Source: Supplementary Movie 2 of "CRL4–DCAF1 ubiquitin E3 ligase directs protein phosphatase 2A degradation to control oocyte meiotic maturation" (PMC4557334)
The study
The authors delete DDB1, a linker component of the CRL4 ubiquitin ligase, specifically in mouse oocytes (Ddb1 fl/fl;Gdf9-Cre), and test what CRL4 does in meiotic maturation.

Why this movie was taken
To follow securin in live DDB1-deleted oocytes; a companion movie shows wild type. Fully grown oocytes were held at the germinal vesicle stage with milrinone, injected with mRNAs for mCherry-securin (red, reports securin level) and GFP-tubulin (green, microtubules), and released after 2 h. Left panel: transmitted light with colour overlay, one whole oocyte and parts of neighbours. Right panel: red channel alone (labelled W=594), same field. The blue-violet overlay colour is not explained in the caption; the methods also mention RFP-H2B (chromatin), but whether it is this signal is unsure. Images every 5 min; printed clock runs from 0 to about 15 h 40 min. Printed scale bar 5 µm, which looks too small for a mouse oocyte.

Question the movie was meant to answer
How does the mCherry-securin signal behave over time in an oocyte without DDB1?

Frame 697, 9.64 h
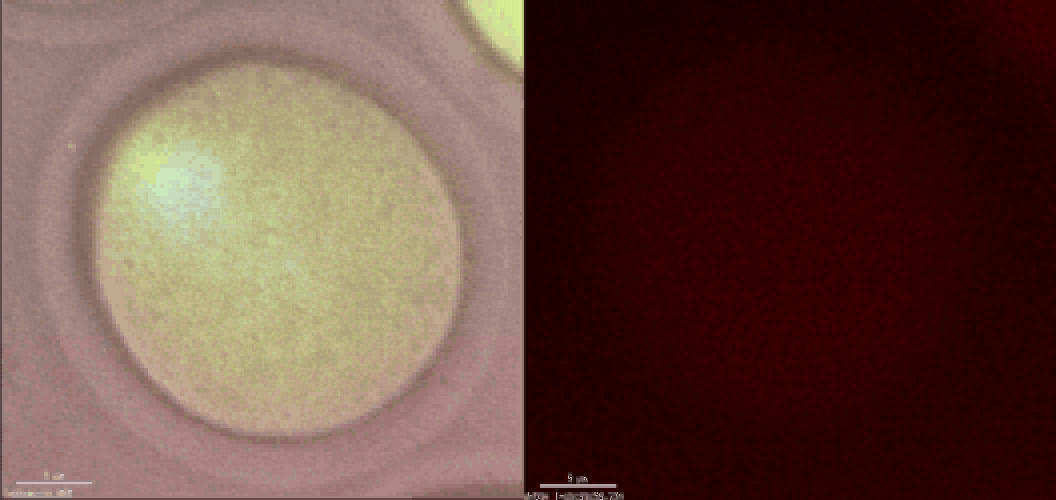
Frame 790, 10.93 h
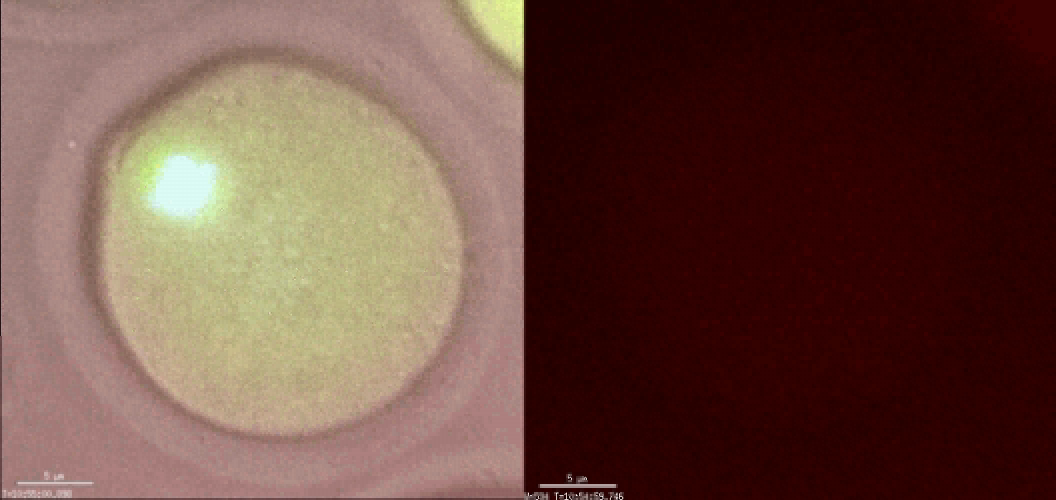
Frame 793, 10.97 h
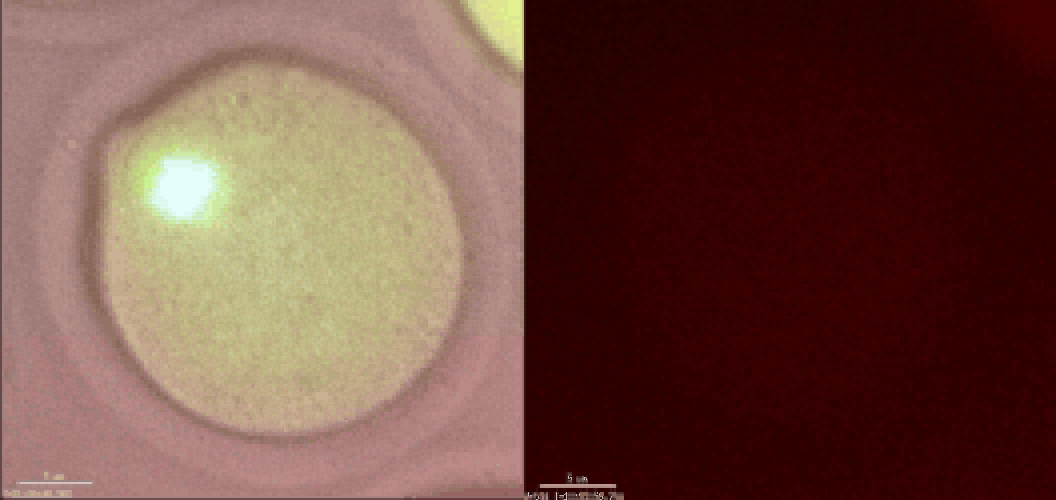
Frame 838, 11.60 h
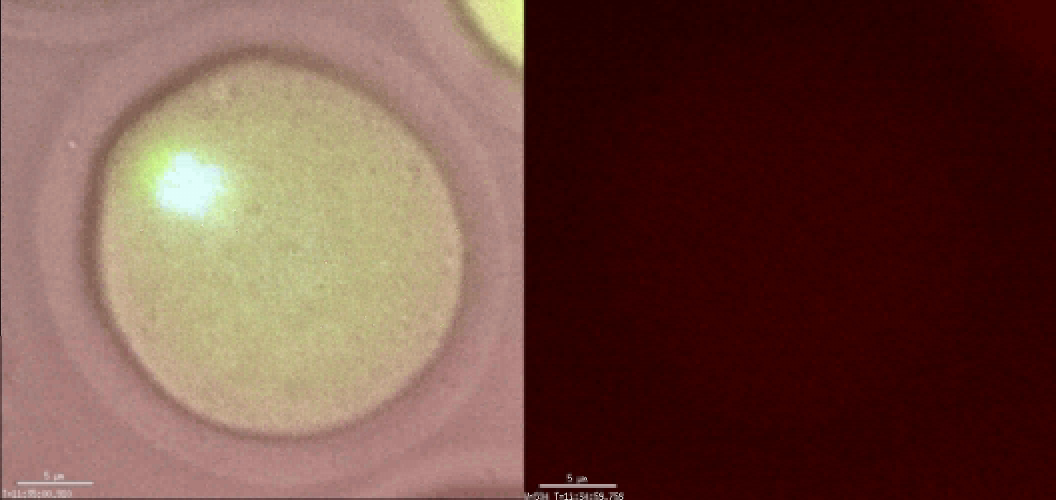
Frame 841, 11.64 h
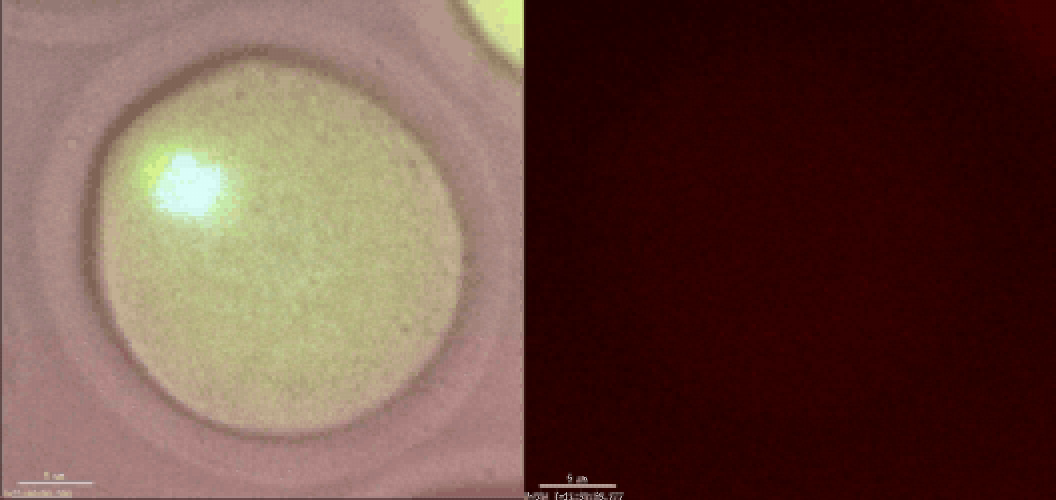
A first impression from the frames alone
Securin is destroyed but the DDB1-deleted oocyte does not divide for about five hours. Seen: mCherry-securin falls between about 8.3 and 10.7 h to under half of its plateau contrast. The chromatin then stays as one mass and no polar body forms by 15.67 h. Known: securin loss normally frees separase, and homologues part soon afterwards. Inference: APC/C acted on securin, but a later requirement failed. Candidates are CDK1 loss, separase activity, a cleavable form of arm cohesin, or the spindle. Because cohesin must be phosphorylated to be cut, a phosphatase that persists without CRL4 is a plausible cause. This probably bears on the study's main result, so it may not be new, and it is one cell.

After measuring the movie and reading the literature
Securin falls, yet one mutant oocyte stays undivided
In one filmed mouse egg cell lacking DDB1, the brake protein securin is destroyed but the chromosomes stay in one mass and no polar body is cut off for the next five hours, which the source paper already reports and plots.

The movie cannot say which step failed: separase activity, cyclin B1 loss and Rec8 phosphorylation were measured neither here nor in the paper. What it shows, in 1 of 1 mutant oocytes, is that securin goes and division does not follow.

To split paired chromosomes an oocyte destroys securin, freeing separase to cut the cohesin joining them. Against local background the reporter holds near 20.9 grey levels, starts falling at about 8.3 h, is half-way down at 10.0 h and settles near 41% of plateau. The floor ranges from 20% to 56% with the background chosen, so only the fall is firm. Bleaching is excluded by the neighbouring cell, whose red stays at 97%. From 10 h the chromatin is one connected mass and no polar body appears. Before 9.4 h the chromatin is out of focus and cannot be judged.

The same measurement on the single wild-type movie finds the expected case: securin half-gone at 11.3 h, floor 39%, and a polar body starting at about 11.2-11.5 h. The mutant fell 1.3 h earlier; the paper's averages show a smaller lead.

The source paper reports all of this. It names this movie, states that securin is 'normally degraded', plots five oocytes per genotype and shows endogenous securin falling. Spreads show homologues still joined, with SMC3 on the arms. Its explanation is the one the first reader guessed: without CRL4, PP2A-A accumulates on chromosome arms. Overexpressing PP2A-A copies the failure incompletely, with some polar bodies still forming; removing Ppp2r1a as well restores polar bodies to 68%. Evidence that cuts the other way: spindles are abnormal too, misalignment survives the rescue, and CDK1 can restrain separase without securin. I put PP2A-protected cohesin at about 75%.

One detail I did not find in the paper. The cortex above the spindle bulges by about 21 px, peaking exactly at the securin half-fall, and flattens by about 13 h, while opposite rays show no such peak. The chromatin then moves about 60 px inward without matching image drift. It may be an abandoned polar body. CDK1 loss can cause protrusion even when chromosomes cannot part, and a preprint reports polar-body retraction under excess cohesion. It is one cell, and rotation or movement in depth is not excluded, so it is a lead only.

The submitted finding is real, correctly read and already published.

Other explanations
1. Separase held off because CDK1 stays high. For: cyclin B1-CDK1 alone restrains separase when securin is depleted (PMC12017502); not tested in the paper. Against (indirect): the cortex bulges at securin half-fall, and CDK1 loss triggers protrusion (PMC6168559). About 15%, may act jointly. 2. Spindle or attachment defect alone. For: disrupted spindles, lagging chromosomes (Fig. 1e, Supp. Fig. 2b). Against: does not explain SMC3 kept on arms. About 8%. 3. Homologues parted along the viewing axis. Against: spreads show intact bivalents (Figs 2a, 5f). Not excluded by this single-plane movie itself. Under 2%. 4. Reporter only, or bleaching. Against: endogenous securin falls (Fig. 2b); neighbour red stays at 97%. Under 2%. 5. Focus change dims red. For: the spindle sharpens at 9.6-10 h, mid-fall. Against: diffuse signal, neighbour stable, same size of fall in wild type (39% floor) and n=5 plot. Under 3%.

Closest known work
PMC4557334 (source, opened): same movie, finding and explanation; nothing left as new in the submitted finding. For the extra bulge: PMC13192740 (2026 preprint, passages opened) reports failure of meiosis I with polar-body retraction in 16.6% of juvenile mouse oocytes, linked to excess cohesion; same kind of event, different cause. PMC6168559 (passages opened): CDK1 inactivation drives protrusion even with securin stable and chromosomes joined. PMC12017502 (passages opened): CDK1 holds separase off without securin. PMC9656630 (review, passages opened): mammalian Rec8 must be phosphorylated, by Aurora B/C, to be cleaved. PMC7072534, PMC4662447, PMC3690527: seen in search only. Left as new: at most, a transient bulge in one DDB1-deleted oocyte.

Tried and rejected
Raw red brightness: rejected, background steps. Bleaching or lamp drift: rejected by the stable neighbour. Chromatin tracking before 9.6 h: rejected, out of focus. First bulge measure by circle fit: too noisy, residual SD about 18 px; replaced by fixed rays. Stage drift as the source of inward chromatin movement: rejected (at most 1.4 px after 10 h); the small debris patch failed to register at frame 1057 and was not relied on. Late chromatin spur as anaphase: rejected, mass stays connected and misaligned chromosomes are reported. Last wild-type frame loops back to the start and was not used. My earlier wording that the mutant leads wild type by about an hour 'as in the averages' is corrected: 1.3 h in these two cells, less in Fig. 2c.

